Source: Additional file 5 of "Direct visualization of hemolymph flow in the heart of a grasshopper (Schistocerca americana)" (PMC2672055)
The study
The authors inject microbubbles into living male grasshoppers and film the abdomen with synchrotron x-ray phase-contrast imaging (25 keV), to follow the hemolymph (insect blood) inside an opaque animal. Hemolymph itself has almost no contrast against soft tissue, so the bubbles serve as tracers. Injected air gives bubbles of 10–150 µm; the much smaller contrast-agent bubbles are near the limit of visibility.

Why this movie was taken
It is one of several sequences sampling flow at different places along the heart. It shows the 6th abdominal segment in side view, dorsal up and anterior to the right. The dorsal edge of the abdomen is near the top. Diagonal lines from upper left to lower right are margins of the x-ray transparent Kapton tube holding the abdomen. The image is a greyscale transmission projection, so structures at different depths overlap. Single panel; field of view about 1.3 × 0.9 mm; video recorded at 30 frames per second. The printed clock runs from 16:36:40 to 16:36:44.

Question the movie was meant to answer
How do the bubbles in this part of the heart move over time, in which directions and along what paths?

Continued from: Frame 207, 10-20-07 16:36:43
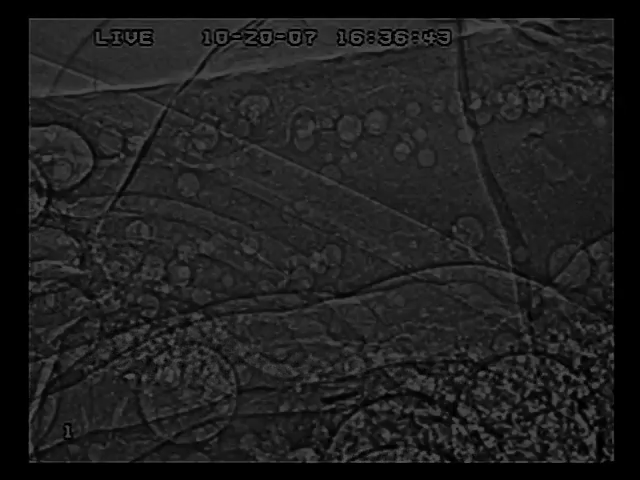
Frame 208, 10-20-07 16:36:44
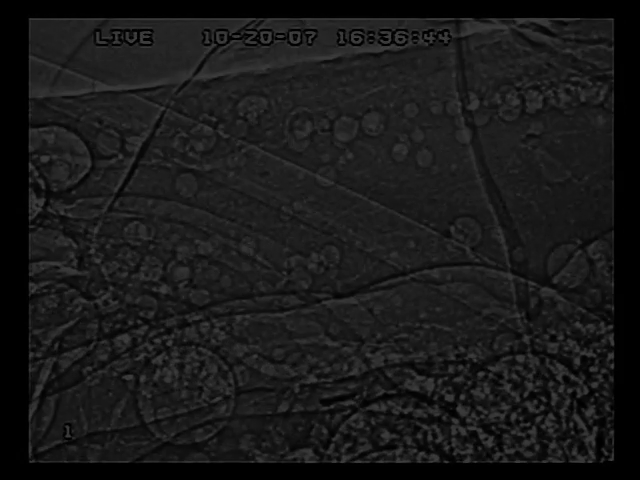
Hemolymph in the dorsal row is probably still drifting backward, but more slowly. In this single step of about a thirtieth of a second the two large bubbles shift about 5–8 µm posteriorly. The oblique strands, the profile nearest the cuticle and the small bubbles ventral to the row go back by about 4–5 µm, so most of this is a shared segment or holder movement. The 2–4 µm left over are near the limit of measurement, yet continue the preceding backflow in the same direction, so a true stop cannot be claimed.

Beneath the arched strands, one bubble holds its place or edges forward by a few micrometres while its surroundings recoil, too little to show renewed supply. Bubbles still crowd there, so their apparent thinning in the last note was probably due to dimness. The membranes and granular lobe are also almost still.

Over these four seconds, then, the row is carried forward about 190 µm early and later loses some 75–80 µm, with forward swings returning roughly every 0.7 s but unequal in strength. Neither heartbeat nor abdominal pumping can be singled out as the driver.

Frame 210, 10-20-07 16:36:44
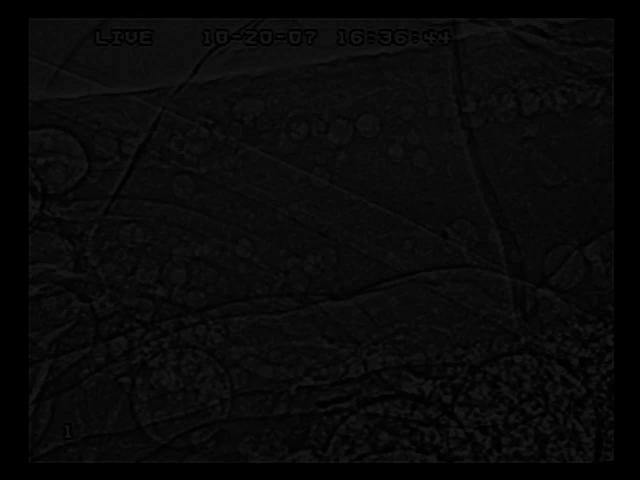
Hemolymph in the dorsal row keeps a last, slowing backward drift as the record ends. The two large bubbles go back about 10–15 µm in under a tenth of a second. The anterior oblique strand, the small bubbles ventral to the row, the bubble on the deep strands and the large profile shift about 8–10 µm the same way, so most of this is segment or holder movement. The 3–4 µm left over have the same direction as the preceding steps, which makes a fading backflow likelier than a complete stop, although the image fades almost to black.

The bubbles beneath the arched strands keep their arrangement, and the deep membranes and granular tissue show no separate rise or sinking. No new forward pulse and no new visceral shift begin before the record ends, so it stops partway through a cycle. Without a traceable heart wall, this phase could be relaxation between heartbeats or part of abdominal pumping.

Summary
The insect heart is a muscular dorsal tube that generally takes in hemolymph through ostia and drives it by contraction waves, while abdominal pumping can change the pressure around it. Here bubbles reveal flow only where they move relative to strands and cuticle.

During 16:36:40, hemolymph below the dorsal cuticle edged anteriorly, reversed for about 0.2 s, then surged forward at roughly 0.3–0.4 mm/s. Forward flow slowed to about 0.15 mm/s, surged again to 0.3 mm/s in 16:36:41, then turned. Afterwards the dorsal row lost ground in steps: small retreats of about 15–45 µm, separated by a weak forward swing, a standstill of about 0.4 s and another weak forward swing. It was still drifting back slowly at the end. Below the row, groups of bubbles arrived and left in bursts lasting about 0.1 s.

Deep viscera shifted abruptly with these bursts. More slowly, the segment and its holder rocked forward and back about every 1.2 s. Heart wall, ostia and valves were never identified, so heartbeat and abdominal pumping remain possible drivers.

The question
The movie shows oscillating flow. Bubbles of the dorsal row move along the body axis in both directions: about 190 µm forward net in the first 1.6 s, then some 75–80 µm back. Forward swings return roughly every 0.7 s (about 1.3 Hz), though they differ greatly in strength. Dorsal-vessel pulse rates of 0.92 and 2.1 Hz have been reported for Schistocerca [PMC10036482], so a heartbeat is possible, but four seconds and an unseen wall cannot prove it. A second, oblique path rises anteriorly from beneath the arched strands toward the row; bubbles climb it at up to about 0.4 mm/s at 16:36:41, while the quickest arrivals and departures are too fast to follow individually. Adjacent bubbles sometimes differ in speed or direction. Side-view projection cannot place these paths inside the heart or pericardial sinus.

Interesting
1. Bubbles ventral to the dorsal row arrive and leave repeatedly (16:36:40–43), and in the last second their group returns to nearly the same arrangement. This could be inflow toward the heart, the same bubbles carried to and fro, or changing overlap. Confidence: high for the recurrence, low for its cause. Test: film from two angles at a higher frame rate and locate the ostia by dissection or tomography.

2. The abrupt arrivals and departures coincide with abrupt shifts of the deep anterior granular tissue. In the first two seconds the row also runs forward mostly as the deep membranes rise, and slows or goes back as they sink; later that direction is less consistent. Over the movie the deep membrane also comes about 75–80 µm closer to the dorsal cuticle. Confidence: high for the coincidence, low for which drives which. Test: record abdominal pressure, ventilation and heartbeat with bubble tracking, then suppress pumping.

3. A crowded band of rounded profiles persists in the anterior dorsal region. It moves in time with the row, over about a third of the distance, while the cuticle above it does not. That favours bubbles packed in a connected vessel or sinus over fixed fat body or pericardial cells. Confidence: moderate. Test: image before and after injection, then section the same region.

